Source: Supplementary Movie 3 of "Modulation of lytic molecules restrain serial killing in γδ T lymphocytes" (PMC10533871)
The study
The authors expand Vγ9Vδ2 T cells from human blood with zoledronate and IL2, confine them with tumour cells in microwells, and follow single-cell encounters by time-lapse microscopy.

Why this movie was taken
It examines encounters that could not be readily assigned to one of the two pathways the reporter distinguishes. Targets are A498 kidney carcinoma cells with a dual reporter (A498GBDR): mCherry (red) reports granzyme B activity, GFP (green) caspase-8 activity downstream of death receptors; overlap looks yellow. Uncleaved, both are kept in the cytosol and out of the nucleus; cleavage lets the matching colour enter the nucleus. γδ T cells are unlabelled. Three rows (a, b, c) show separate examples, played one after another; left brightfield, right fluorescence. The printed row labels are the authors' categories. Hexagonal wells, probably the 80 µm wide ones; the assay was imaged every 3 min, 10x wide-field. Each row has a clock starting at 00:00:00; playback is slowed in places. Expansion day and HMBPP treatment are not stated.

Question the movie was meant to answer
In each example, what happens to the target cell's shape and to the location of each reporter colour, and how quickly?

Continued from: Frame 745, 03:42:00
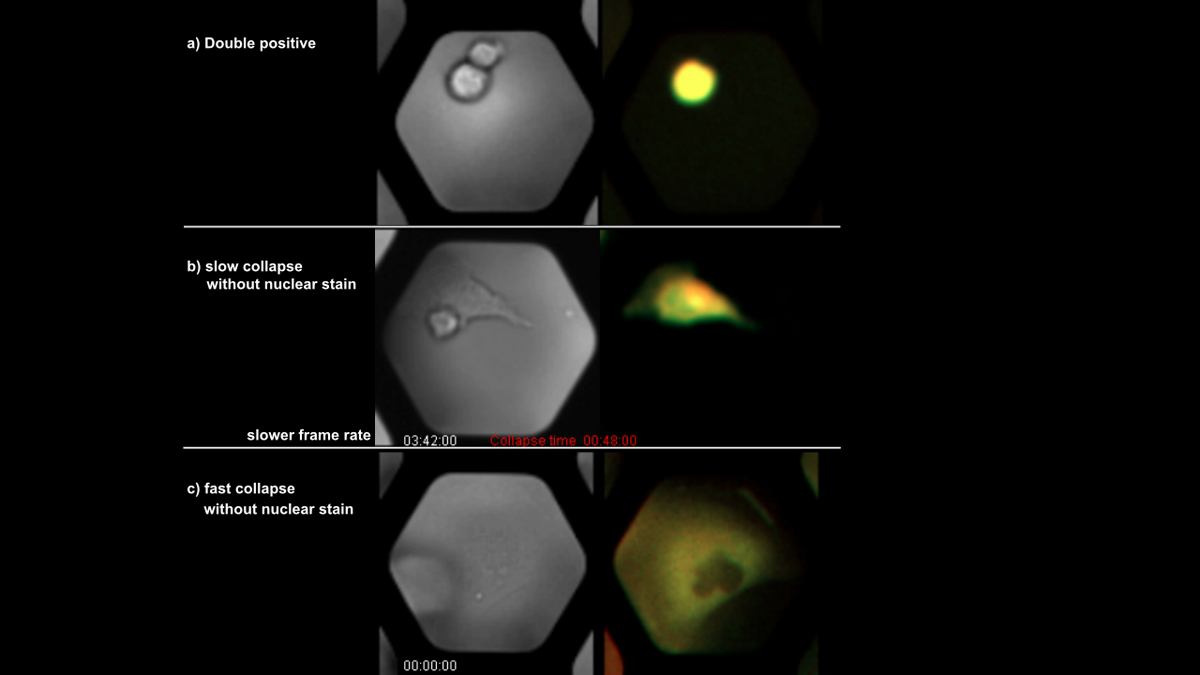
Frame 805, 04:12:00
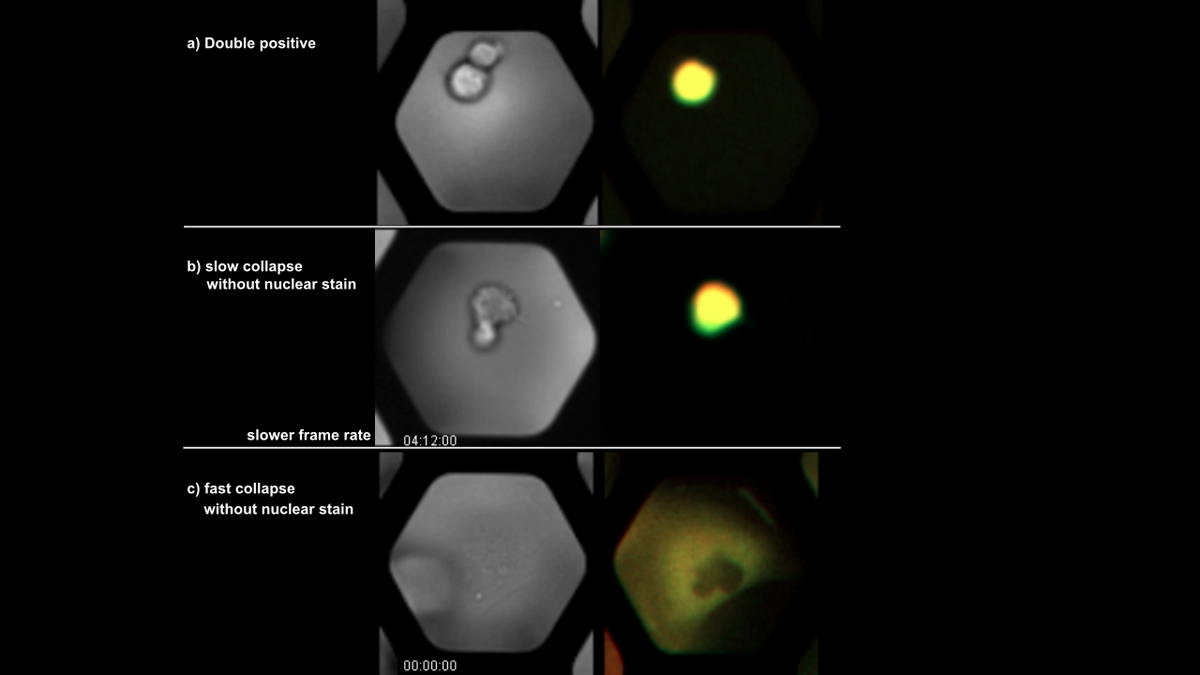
The target in b finishes its collapse, and the last phase is quick even though the onset was slow. Between 03:45 and 03:57 it thickens sharply. By 04:12 its body is a lump about 20 µm across, down from roughly 50 µm overall at 03:42 (assuming an 80 µm well). Unlike in a, the thin end beside the γδ T cell withdraws first. The far process narrows to a strand, probably a retraction fibre still held by a remaining adhesion while cortical tension rounds the body.

The target's outline turns knobbly by 04:06, probably from small blebs, which makes apoptotic-like contraction plausible. It keeps both reporters, arguing against gross membrane rupture. At 03:45 its nuclear area is already about as bright as the cytosol in both channels, so no nuclear exclusion is left, and brightness then hides the nucleus; further cleavage cannot be excluded. The red and green rims are channel misalignment.

The T cell moves with the retracting edge, stays attached and elongates at 04:12. Row c has not started.

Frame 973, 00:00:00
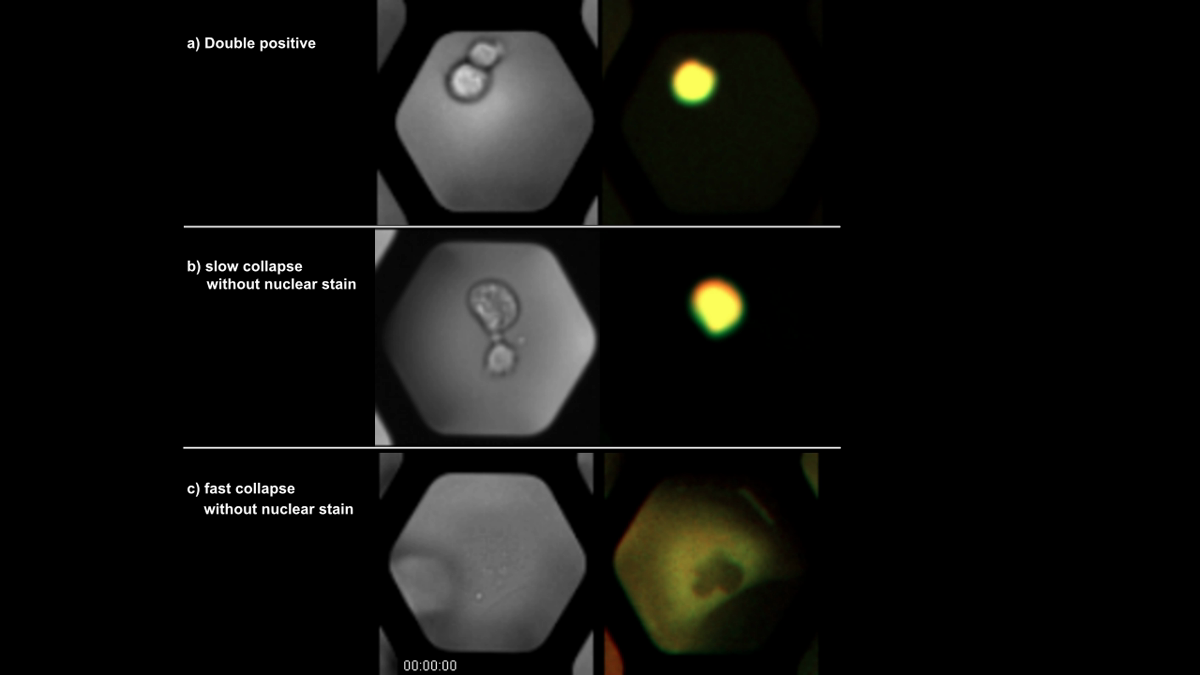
The target in b has finished collapsing, and its γδ T cell is pulling away while still tethered to it. The target's last retraction strand has gone by 04:24 and its body becomes a rounder, knobbly-edged lump, probably because its remaining adhesions have let go. The T cell stays pressed against it through 04:54, so contact outlasts most of the collapse by about an hour.

By 05:09 the T cell has shifted outward, and from 05:15 it is joined to the target only by a thin, beaded neck, which lasts to the end of the clip at 05:30. The target tapers toward it, and the reporter-filled cytosol tapers too, so the crawling T cell is probably pulling on membrane that still adheres.

The target's outline smooths and looks slightly larger in brightfield. That could be late swelling, but the reporter area barely grows, so a focus change also fits. Both reporters remain bright, arguing against gross rupture, though saturation hides slow leakage and nuclear location. Row c is still at zero.

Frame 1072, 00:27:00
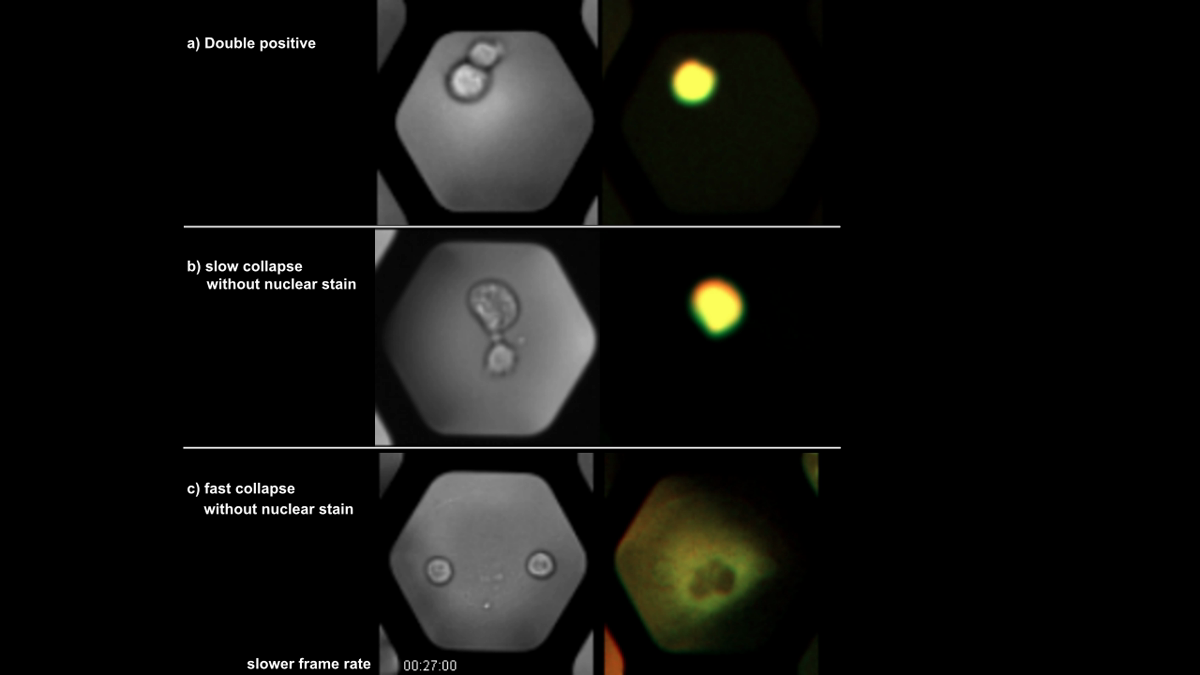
Two γδ T cells have reached the target in c and are probably engaging it, with no killing detectable yet. One elongated T cell is visible by 00:06; it crawls inward, rounds briefly at 00:15 and ruffles again at 00:18, when a second appears at the opposite corner. By 00:21 to 00:24 both are compact spheres about 10 µm across (assuming an 80 µm well), the second having moved roughly 10 µm inward, and neither shifts by 00:27. As in a and b, this fits crawling cells that have stopped on antigen, though it does not prove a synapse.

Matching the channels, one T cell overlies the broad lamella, where a faint ring in the reporter signal suggests it dents or refracts the cytosol beneath. The other sits at the tapered edge nearer the nucleus.

The target has withdrawn a thin process along one wall but stays flat and anchored. Its lobed nucleus, or cluster of nuclei, still excludes both reporters, so neither protease has detectably acted. Rows a and b are held on their last images.

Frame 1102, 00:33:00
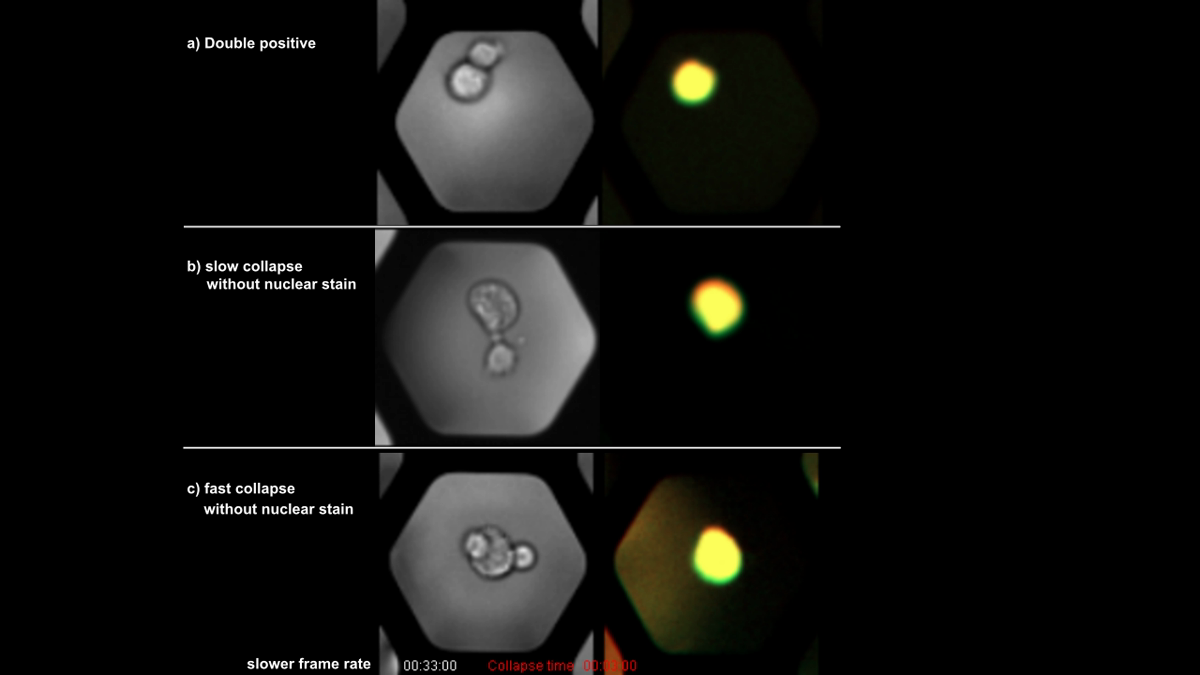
The target in c collapses almost at once while both γδ T cells hold on. It is still spread across about 65 µm at 00:27, shrinks to roughly 35 µm with one trailing process by 00:30, and is a knobbly mass about 20 µm across by 00:33 (assuming an 80 µm well). The authors' clock reads zero at 00:30, but contraction is already well advanced. The T cells move from about 40 to 20 µm apart by 00:30, probably carried inward on the retracting membrane, which supports firm attachment.

At 00:30 a smaller dark nuclear gap remains between the T cells, no fuller relative to the cytosol in either channel than at 00:27, so contraction precedes any detectable nuclear mCherry or GFP. By 00:33 thickening and saturation hide the nucleus. Perforin-driven calcium influx could trigger such sudden actomyosin contraction, and two attackers might add their hits; sublethal CTL hits do add up on melanoma cells (PMC8410835), but both are guesses here. Cleavage could have begun just before 00:30, since freed reporter of this type takes about a minute to cross into the nucleus (PMC6092488). The retained reporters argue against gross membrane rupture.

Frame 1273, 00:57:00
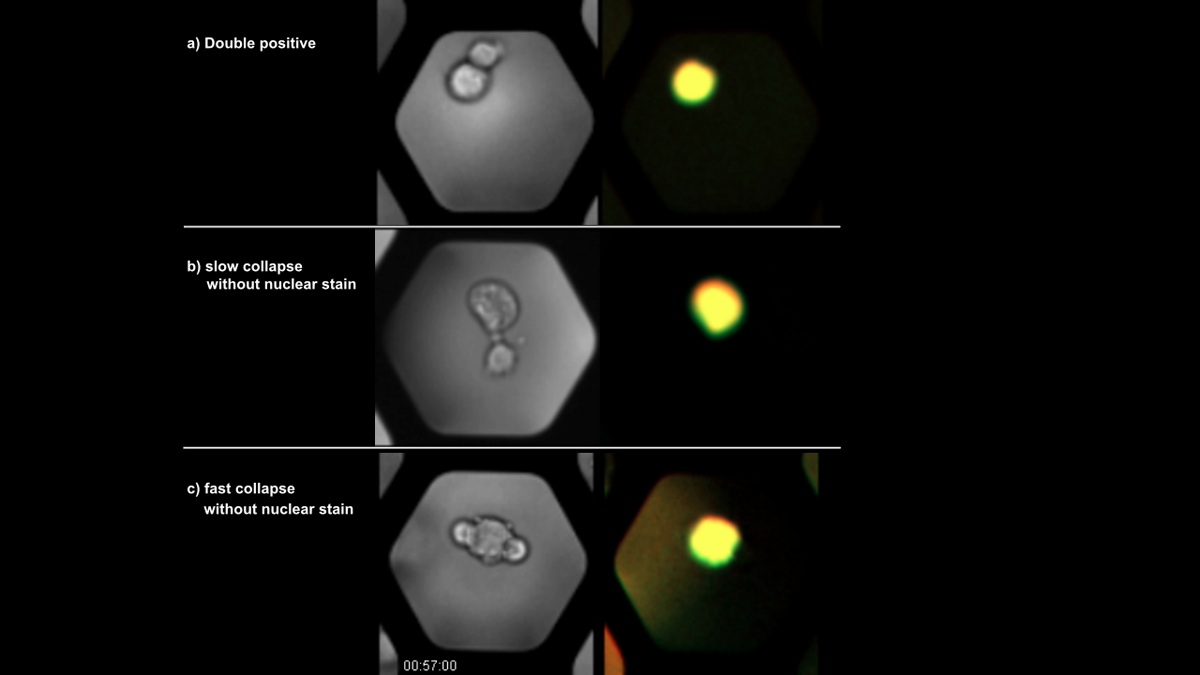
The target in c rounds up quickly and then blebs in a short burst, while both γδ T cells stay attached on opposite sides. By 00:36 to 00:42 it is a fairly smooth sphere, and the T cell that had overlain it now sits at its flank, so tension probably finished pulling the body together once its adhesions let go. The collapse itself therefore took no more than about 10 min.

Its surface roughens by 00:48, small blebs crowd its whole free margin at 00:51 to 00:54, and by 00:57 fewer, coarser ones remain and the reporter outline is scalloped. Blebbing thus intensifies some 20 min after collapse, whereas in a it accompanied contraction. This delay would fit a fast, caspase-independent contraction followed by caspase-driven ROCK1 activation, but continuing perforin injury and membrane repair could also cause blebs.

One reporter-free notch coincides with a T cell, which is probably pressing into the corpse. The three cells shift about 7 µm together, supporting firm attachment. Both reporters stay bright, arguing against gross rupture, but saturation still hides the nucleus, so late cleavage cannot be excluded.

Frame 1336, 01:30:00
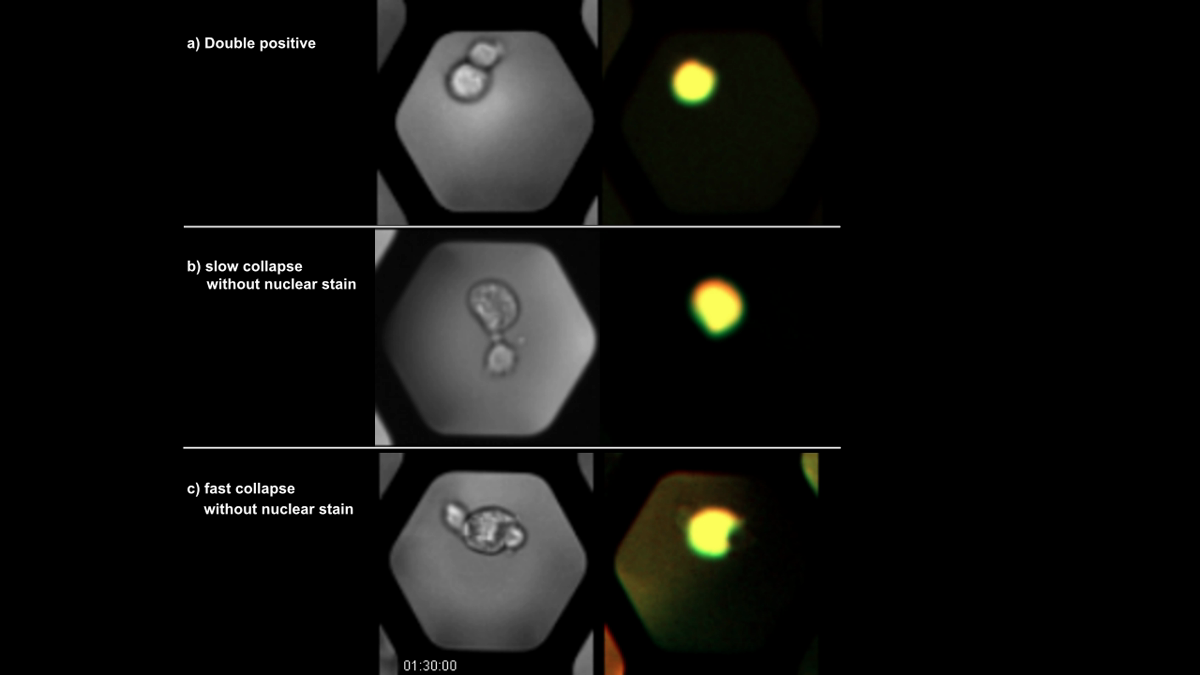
One of the γδ T cells in c starts to detach about an hour after the collapse, while its partner presses deeper into the corpse. The target's blebs are a short burst: they are mostly gone by 01:00 and its outline is smooth by 01:06. Its cortical contraction has probably subsided, though membrane repair could also smooth the surface.

Both T cells stay rounded at opposite flanks through 01:24. By 01:30 one has elongated and moved its body roughly 5 µm farther from the target's centre (assuming an 80 µm well), still touching at its base. This resembles the disengagement in a and b. The other lies in a reporter-free notch that deepens from about 01:06, so it is probably indenting the soft corpse.

The target looks coarser inside by 01:30, perhaps from condensation or changed focus. A faint reporter haze beside the departing T cell could be shed material or membrane uptake, but also glare. The bright retained reporters still argue against gross rupture, and saturation still hides the nucleus.

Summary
Vγ9Vδ2 T cells search the microwells, stop on A498 targets and remain attached while they collapse. Granzyme B from granules, or death receptors acting through caspase-8, could drive killing. The reporters read these proteases, but the movie shows neither granule release nor receptor binding.

In a, a T cell is on the target's lamella by about 02:39 to 02:42. mCherry and GFP fill the nucleus from 03:24 to 03:36, and the target contracts and blebs by 03:42, then rounds by 04:12. In b, a T cell arrives at 01:36 to 01:39 and dents the target by 02:48. Both reporters then seep into the nucleus while the target is still flat; it shrinks slowly after about 03:21, thickens sharply from 03:45 and is a lump by 04:12. In c, two T cells are rounded on the target by 00:21 to 00:24, and it collapses between 00:27 and 00:33.

All three corpses keep bright reporters, arguing against gross membrane rupture. T cells start pulling away roughly 40 to 60 minutes after collapse, but none fully separates. Lengths assume 80 µm wells.

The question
The movie answers this partly. Shape is clear. The target in a contracts mainly within about 6 min (03:36 to 03:42) and rounds fully by 04:12. In b, collapse takes about 50 min from visible shrinkage (03:21 to 04:12), or 75 min by the authors' clock (02:54 to 04:09). In c, most takes 6 min (00:27 to 00:33), with rounding by 00:36 to 00:42.

Reporter location is less certain. In a, both rise together to almost nine-tenths of cytosolic brightness by 03:36. In b, mCherry rises from under a fifth to about 0.7 and GFP from about a third to 0.85 between 02:42 and 03:18, and both reach parity by 03:39. So b is not free of nuclear signal, though neither reporter stands out. In c, the nucleus is no fuller at 00:30 than at 00:27. Afterwards thickening and saturation hide every nucleus, so late cleavage is untested.

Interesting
1. In b, and less distinctly in a, both reporters enter the nucleus in parallel without clearly overtaking the cytosol. In the paper's Movie 1, granzyme B killing raises nuclear mCherry alone and death receptor killing raises mainly GFP. A leaky envelope could mimic double cleavage; it occurs in perforin-dependent T cell attack (PMC8410835), and the authors report it with added granulysin. There, however, many cells soon lose their fluorescence, which b does not. The filling in b is fairly sure, its cause a guess. An uncleavable NES reporter plus NLS-tagged protein would separate leak from cleavage, and granulysin-deficient T cells would test that molecule.

2. The target in c contracts before any detectable nuclear signal, and its blebs peak at 00:51 to 00:54, some 20 min after collapse, whereas a blebs as it contracts. Contraction and blebbing may have separate triggers, such as perforin-driven calcium first and caspase-cleaved ROCK1 later, or two attackers may add hits. The order is fairly sure but from one cell. Fast calcium imaging with a caspase-3 reporter, caspase and ROCK inhibitors, and one versus two T cells per well would test it.

3. T cells stay on corpses for 40 to 60 min or more, and a beaded neck links the pair in b from 05:15. Slow release could limit serial killing, and the neck could reflect lasting adhesion or membrane uptake. The lingering is clear, its meaning is not. Membrane-labelled targets, LFA-1 blockade and caspase inhibition would test it.

